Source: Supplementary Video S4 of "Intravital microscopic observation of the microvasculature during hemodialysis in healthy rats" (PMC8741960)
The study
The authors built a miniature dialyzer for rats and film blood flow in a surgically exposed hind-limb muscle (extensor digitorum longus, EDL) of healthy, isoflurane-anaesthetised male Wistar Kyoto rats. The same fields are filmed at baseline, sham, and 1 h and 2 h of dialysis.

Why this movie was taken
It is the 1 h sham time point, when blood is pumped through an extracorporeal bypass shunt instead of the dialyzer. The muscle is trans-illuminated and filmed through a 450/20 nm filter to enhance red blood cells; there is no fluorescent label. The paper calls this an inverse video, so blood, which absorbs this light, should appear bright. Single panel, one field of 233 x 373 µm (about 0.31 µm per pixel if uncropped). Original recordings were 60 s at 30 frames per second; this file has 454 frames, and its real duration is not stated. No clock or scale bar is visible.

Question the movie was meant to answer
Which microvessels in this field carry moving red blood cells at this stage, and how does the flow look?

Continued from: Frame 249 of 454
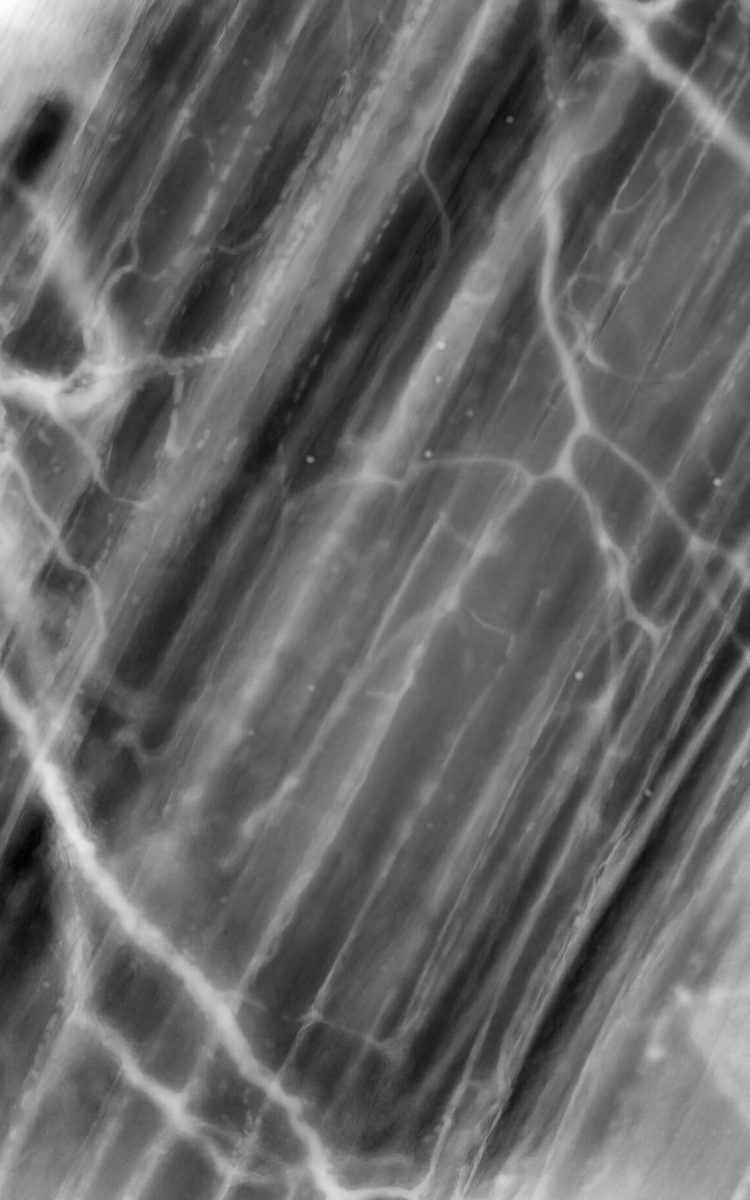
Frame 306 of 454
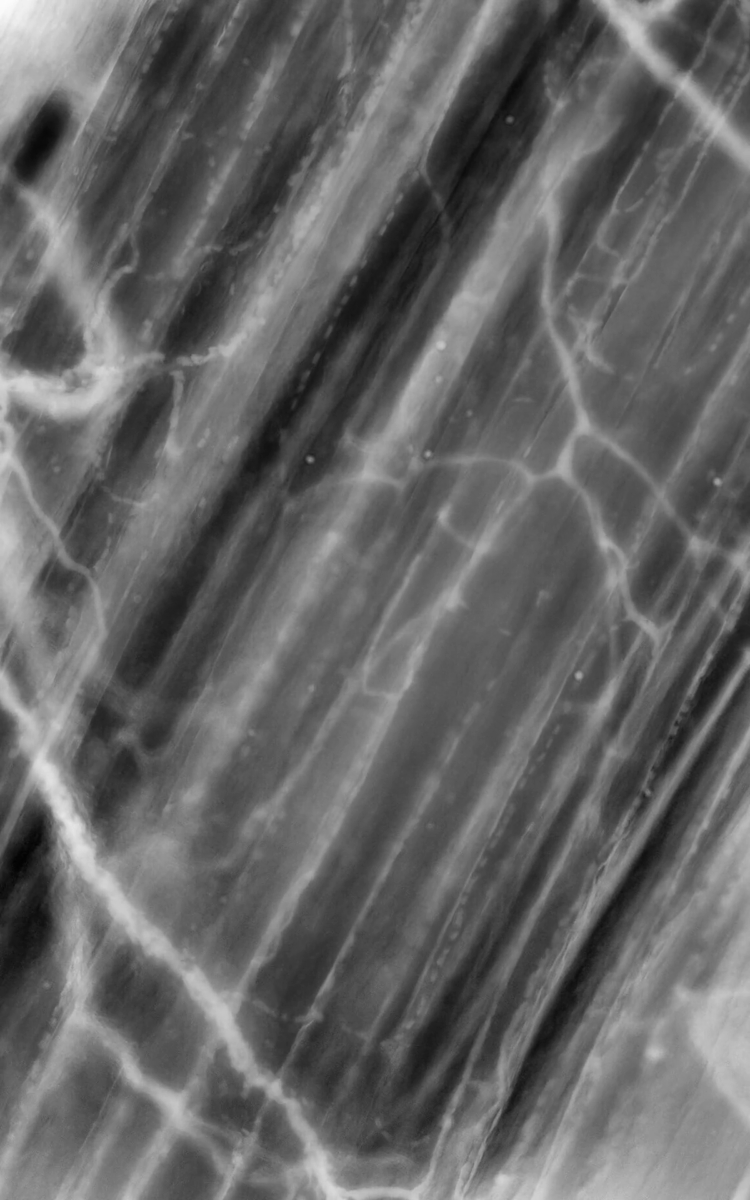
Red-cell flow drops sharply across the whole field. A pale stretch first passes down the arteriolar stem and refills, still moving fast. From about frame 285 cells in the stem then slow to about a fifth of that speed, those in the lower venule to about half, and those in the capillaries to about a third. Gaps and cells still travel in their usual directions. Because arteriole, capillaries, venule and upper-left vessels slow together, the drive for flow has probably fallen upstream of this field; arteriolar constriction out of view, lower arterial pressure or the extracorporeal circuit could each do this. The visible stem column narrows by less than a tenth, so local constriction here is at most mild.

Focus is steady, so the lumpy venular column, the beaded upper-left vessel and the single cells standing out in capillaries fit slow flow. The venular cross-connection breaks into fragments, and the side thread into one segment. In the hooked capillary the plasma gap slows to a crawl halfway up the limb while cells follow below it and the upper link stays clear. A short vessel beside the venule's lower tributary stops altogether from about frame 275.

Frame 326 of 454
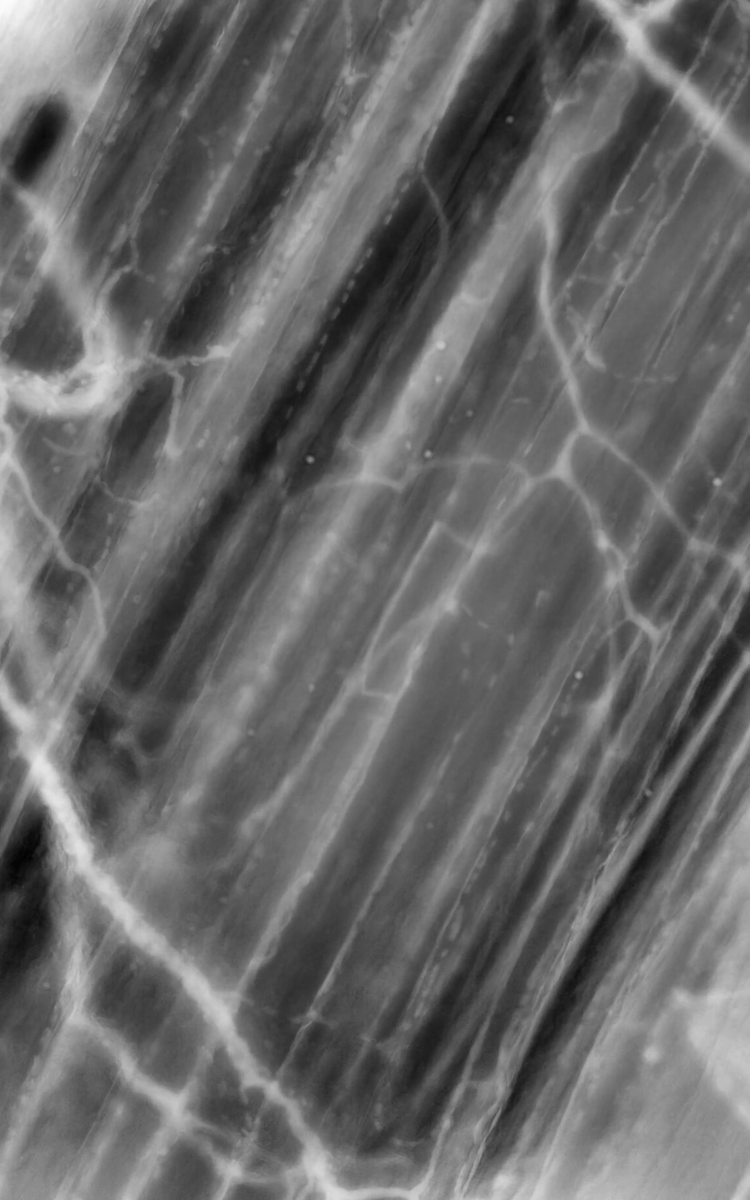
Arteriolar inflow partly recovers, but the capillaries lag behind. Red cells in the stem speed up to two or three times their lowest speed, while those in the fibre-aligned capillaries and the lower venule gain little and the upper-left capillaries still creep. The hooked capillary becomes a nearly complete outline, with its bottom link, long limb and upper link all carrying cells at once, because the slow stream has filled in behind its plasma gap, which is now near the top. A full outline here therefore means crowded, slow cells rather than strong flow. The side thread regains a broken row of cells, and a thin curved capillary crossing the dark fibre fills along its lower part, the end from which its cells arrive.

Delivery is still uneven: the arteriole's sideways daughter thins and becomes patchy, although the stem and fork stay filled at similar width. That favours changing cell division at the fork over a general change in tone.

Dense clusters still form and fade above the venule, consistent with continued drainage. The upper-left vessel loses much of its beading without its cells moving faster, so packing also affects beading. The short vessel beside the lower tributary remains stopped for most of the interval.

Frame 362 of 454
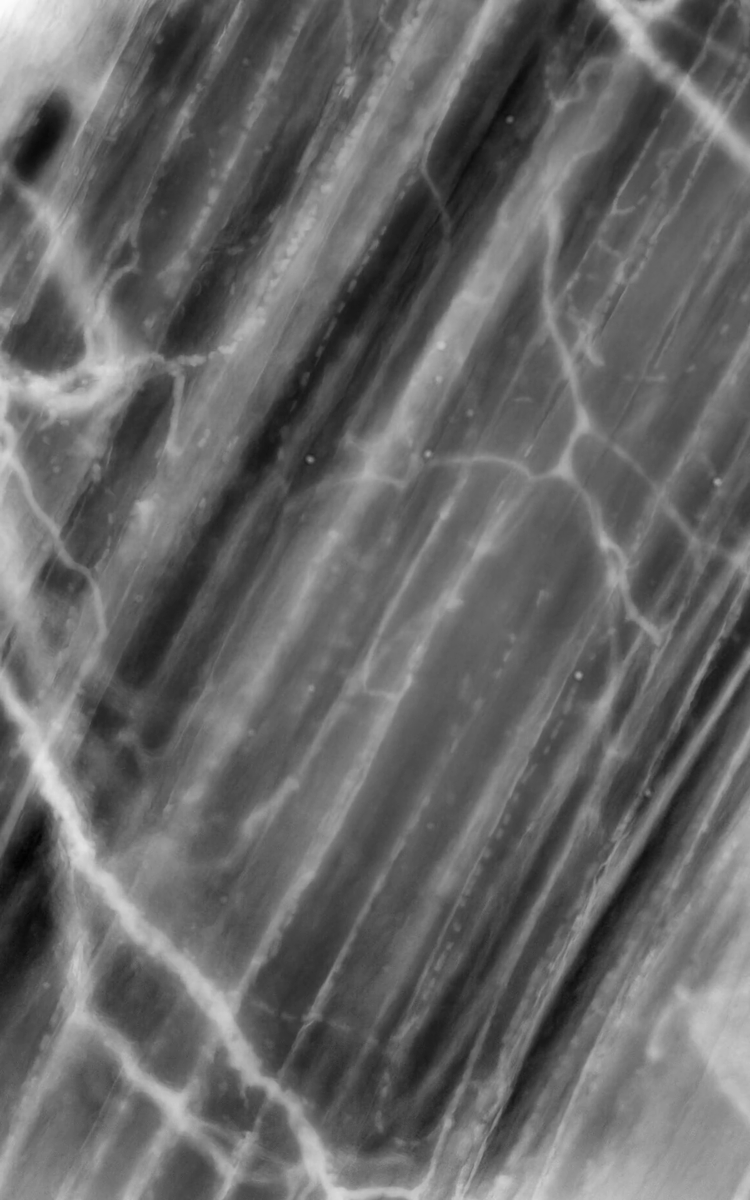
Inflow slackens again: red cells in the arteriolar stem lose about half of the speed just regained, and those in the central capillaries move at a small fraction of their opening speed. The stem stays filled, though its upper part looks a little thinner late on. The sideways daughter, thin and patchy before, becomes a smooth, continuous stream, while the outer daughter fluctuates and ends faint. Opposite changes in two daughters of one fork fit uneven cell division, although local tone could contribute.

Downstream, the hooked capillary keeps its long limb and bottom link, but its cells barely advance, and the plasma gap that was near the top of the limb now spreads through the upper link. The side thread loses its visible cells. The stopped vessel beside the venule's lower tributary starts moving again near the start.

Below the upper-left junction, a thin curved capillary breaks from a continuous thread into short remnants as its last cells drift toward the junction, the final one a compact body, probably one or a few red cells. A brighter clump then appears at the far, upstream end of this capillary. Beading returns in the upper-left vessel, where flow is still very slow. The lower venule stays full at similar width.

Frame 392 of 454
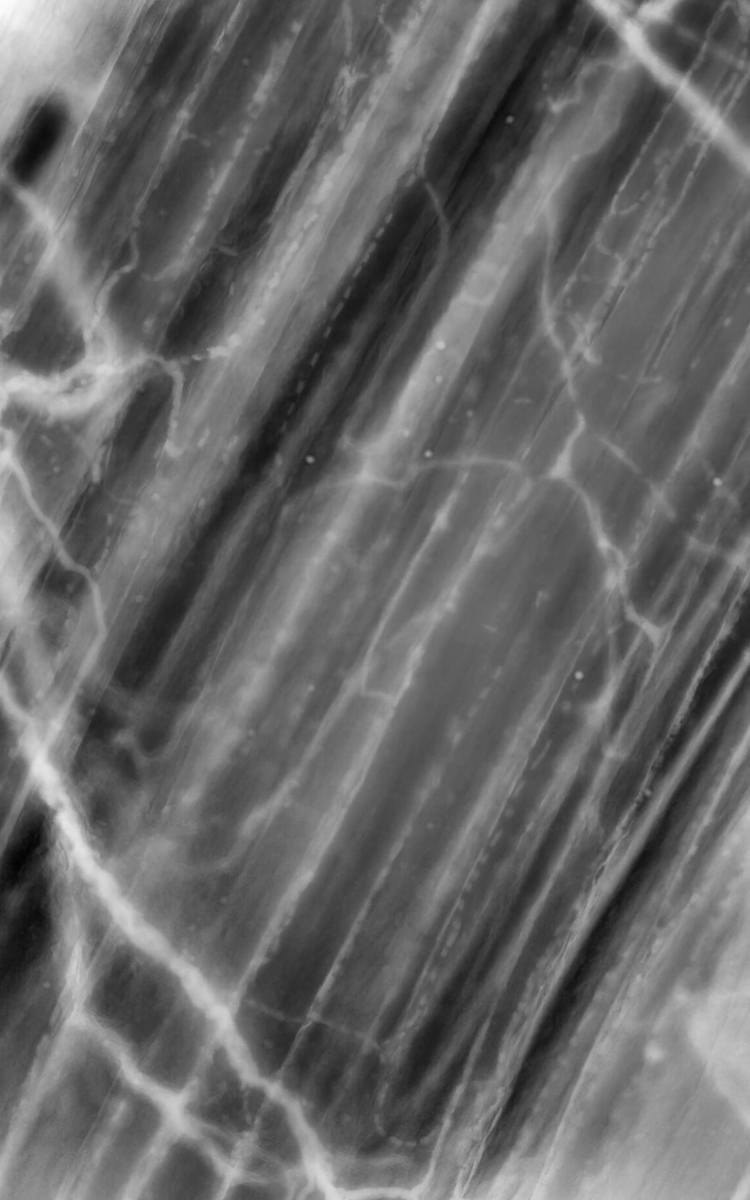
Red-cell delivery through the terminal arteriole weakens and stays slow. Several pale stretches follow one another down the stem, each taking tens of frames where the first gaps took four; the upper stem becomes thinner and uneven, and by the end the sideways and outer daughters are also thinner or patchier. Because stem and daughters pale together, less red-cell inflow explains this better than redistribution at the fork. The visible column is about a seventh narrower than at the start; fewer cells alone could do this, and mild constriction is possible because the wall is not seen. Fibre-aligned capillaries are now at their slowest, about a tenth of the opening speed.

Below the upper-left junction, the clump seen before runs inward along the short curved link toward the junction, and the link empties behind it and later returns faintly. Cells thus drain through this link into the wide vessels at the junction. The upper-left vessel carries separated clumps that creep in the same direction.

In the central fibres, the hook remains filled but almost motionless, and its upper link begins to refill from the limb end. The capillary crossing the dark fibre fills along its lower curve. The lower venule stays full at similar width.

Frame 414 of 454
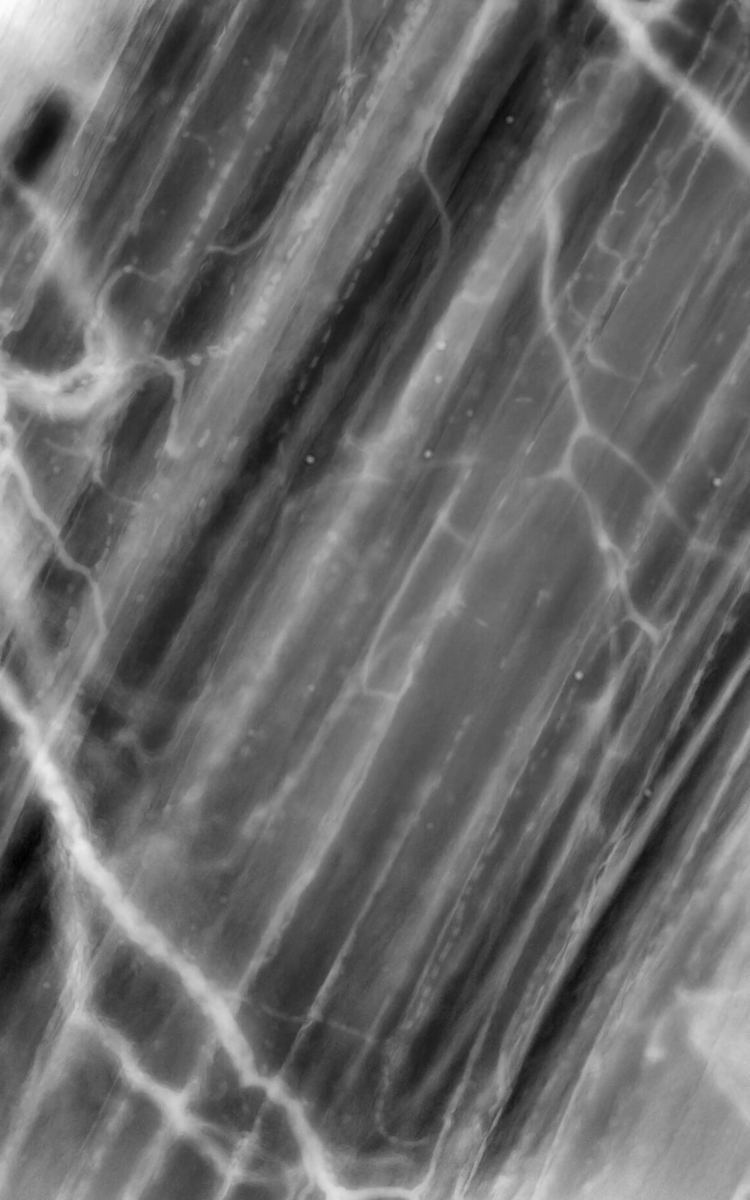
Red-cell inflow recovers in the terminal arteriole. The stem stays pale for most of the interval, then refills into a smooth column reaching the fork, and its cells roughly double in speed; fibre-aligned capillaries speed up with it. The earlier weakening was therefore transient, a period of slow, cell-poor inflow; a reversible constriction upstream is possible but not seen. The outer daughter, briefly almost empty, then lengthens outward from the fork as a continuous stream, while the sideways daughter fades to a faint stub as the last pale stretch is pushed out along it. Unequal cell division or different transit along the two daughters could each give this delay.

Below the upper-left junction, the thin curved capillary fills late. Its cells arrive in bursts from the fibre side and run toward the junction, so this link drains into the wide vessels there. Two fine capillaries above also gain continuous threads.

The central hook keeps its long limb and bottom link, although its cells scarcely move, and the upper link becomes visible as cells finally fill it from the limb. The venule's column smooths at similar width with little change in its measured speed.

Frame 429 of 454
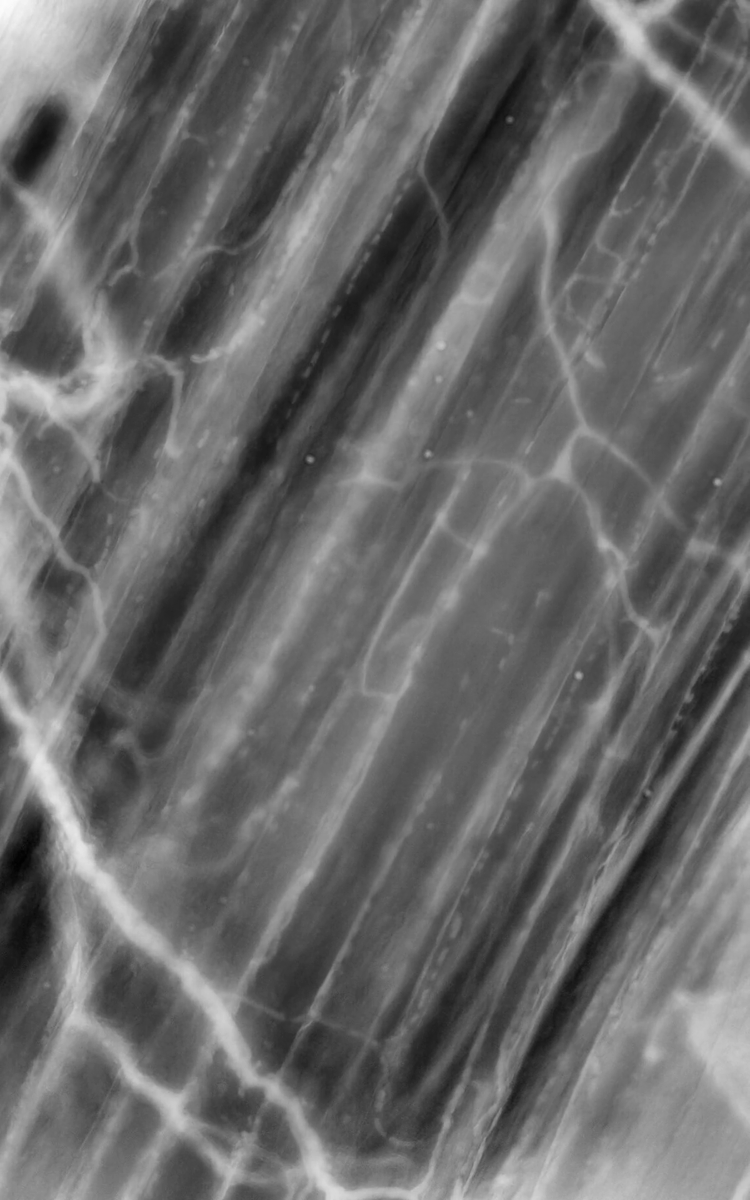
Red cells pour back into the arteriole's sideways daughter, reversing its last fade. From a faint stub at the fork, a thread of cells lengthens outward across several fibres while the stem stays full, confirming outward flow in this branch. The refill also lights the branch that descends between the central fibres, the supply followed earlier to the hooked capillary: from it cells pass to the bottom link and so to the foot of the long limb. The limb itself hardly moves even though its supply has returned. The outer daughter keeps cells near the fork but gains a gap farther out, fitting uneven cell division rather than a common fall in inflow.

Above the upper-left junction, a plasma gap drifts toward the junction through the short hooked branch that joins the looping capillary, so this path looks empty near the junction. Red cells then come down the fibre-aligned capillary behind the gap and stop short of the junction at the end. One slow stream carrying a gap explains this without a switch between routes. The lower venule remains full at similar width, with its red cells moving.

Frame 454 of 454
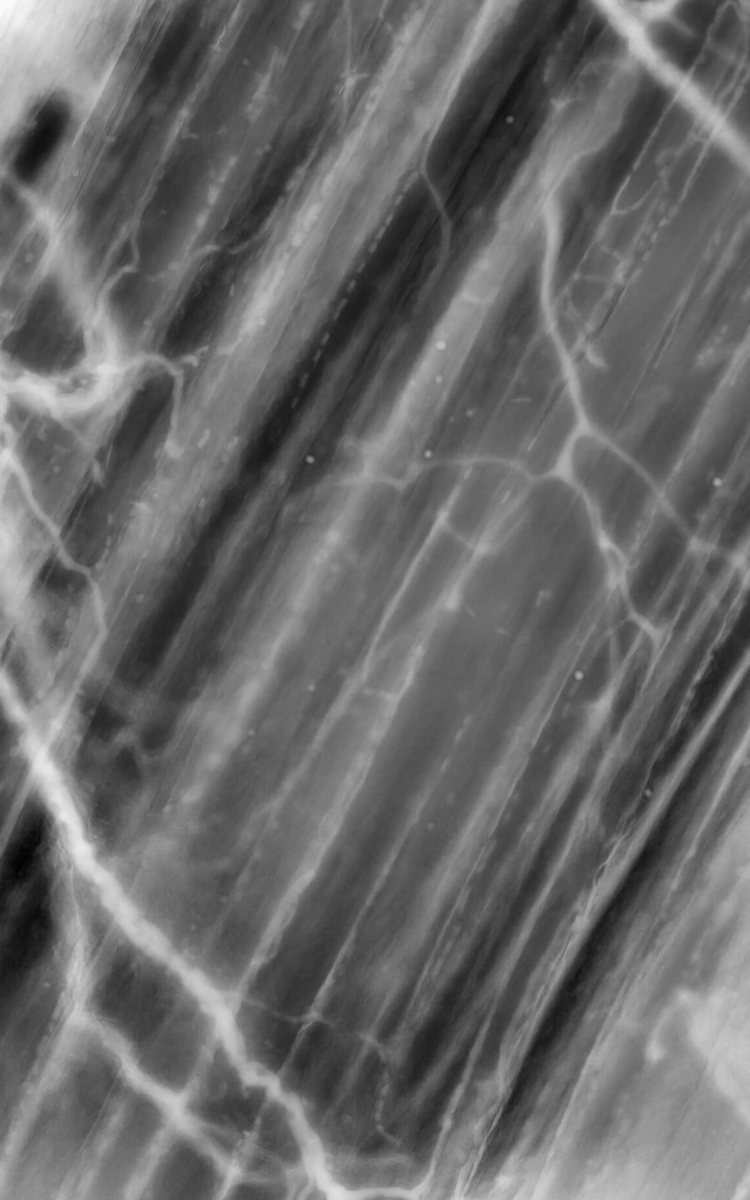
Red cells now travel past the short hooked branch above the upper-left junction and reach the junction itself. The hook first ends short of it, then fills along a curved link into the wide vessel as the plasma gap moves out ahead, and it stays connected to the end. Cells also reach the junction from the beaded vessel and from the links below it, so several small vessels converge here, as they do on a collecting venule. The lower curved link fades for a time but still carries its cells inward.

The arteriole is full from stem to fork, and both daughters carry continuous streams as the outer one closes its gap; higher red-cell inflow is likelier than redistribution. In the central fibres, a stream from the feeding branch runs straight on past the foot of the hook toward the lower venule, while the bottom link, which supplies the hook, becomes fainter as another gap passes through. The hook's long limb stays almost still.

Dense packets above the lower venule thin out, but its lumen stays full. Flow has recovered only in part: capillaries move at about a third of their opening speed and the venule at about half. Red cells thus keep reaching the bed under sham bypass, but at a pace that changes widely.

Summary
In this muscle, a terminal arteriole delivers red cells to capillaries along the fibres, and venules collect them: the lower wide vessel receives fibre-aligned capillaries and a cross-connection, and the upper-left junction receives several small vessels. Haemoglobin makes the cells visible, so a faded vessel may still carry plasma. Times are frame numbers.

Around frames 22–31 a cell-poor stretch passed down the arteriole, and by 42–72 it had gone on into the hooked capillary, which fills through its bottom link, runs up its long limb and empties through the upper link. The alternation of limb and link is a delay in one stream.

The main change is in speed. Flow was brisk until about 150, fell to about half in capillaries and lower venule by 190, and dropped sharply near 300 in arteriole, capillaries and venules together. The stem partly recovered, slowed and paled again until about 405, then recovered. By the end capillaries had regained about a third of their opening speed and the venule about half.

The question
Moving red cells are clear in the arteriole and its daughters, central capillaries, cross-connection, upper-left vessels and both venous sides. The arteriole and venules stay mostly filled; capillaries carry single or clumped cells with plasma gaps. Directions are clear in most tracked vessels, and some neighbouring capillaries run in opposite directions. Perfusion persists but is unsteady: at the slowest, capillaries moved at about a tenth of their opening speed, the hook's long limb almost stalled from about 310, and a short vessel beside the lower tributary stopped for about 50 frames before restarting.

Absolute speed stays uncertain. A tissue jolt about every 34 frames, probably breathing, would be about 53 per minute at 30 frames per second, so the file may be about 15 s in real time. At the stated scale single cells are only about 4 µm long, which seems short. Unfilled capillaries cannot be counted.

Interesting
First, arteriole, capillaries and venules slow together in steady focus (285–310, 350–405). I am confident of this, not of its cause: upstream constriction, arterial pressure and the shunt pump are all possible. In Supplementary Video S5, showing the same field, the arteriole also nearly halts and recovers; in S3 its stream was too fast to track. Pressure, pump and upstream diameter recorded together would separate these causes.

Second, dark bodies creep along the lower venule more than twenty times slower than its red cells, and similar ones appear in S3 and S5. They are probably rolling leukocytes, which are defined by moving slower than red cells (PMC4010495). Confidence is moderate; a leukocyte label would test it, and comparison across stages would show whether bypass changes their number.

Third, cell-poor stretches cross the arteriole repeatedly and its daughters sometimes change oppositely (362, 414, 429). Unequal division of cells and plasma at forks could do this, as could different transit times or local tone. Labelled cells and plasma with wall imaging would help. The venule's scalloping partly follows slow flow, but also focus (42) and packing; whether cells aggregate is unknown, and in one rat study aggregation was induced with dextran (PMC4605724).

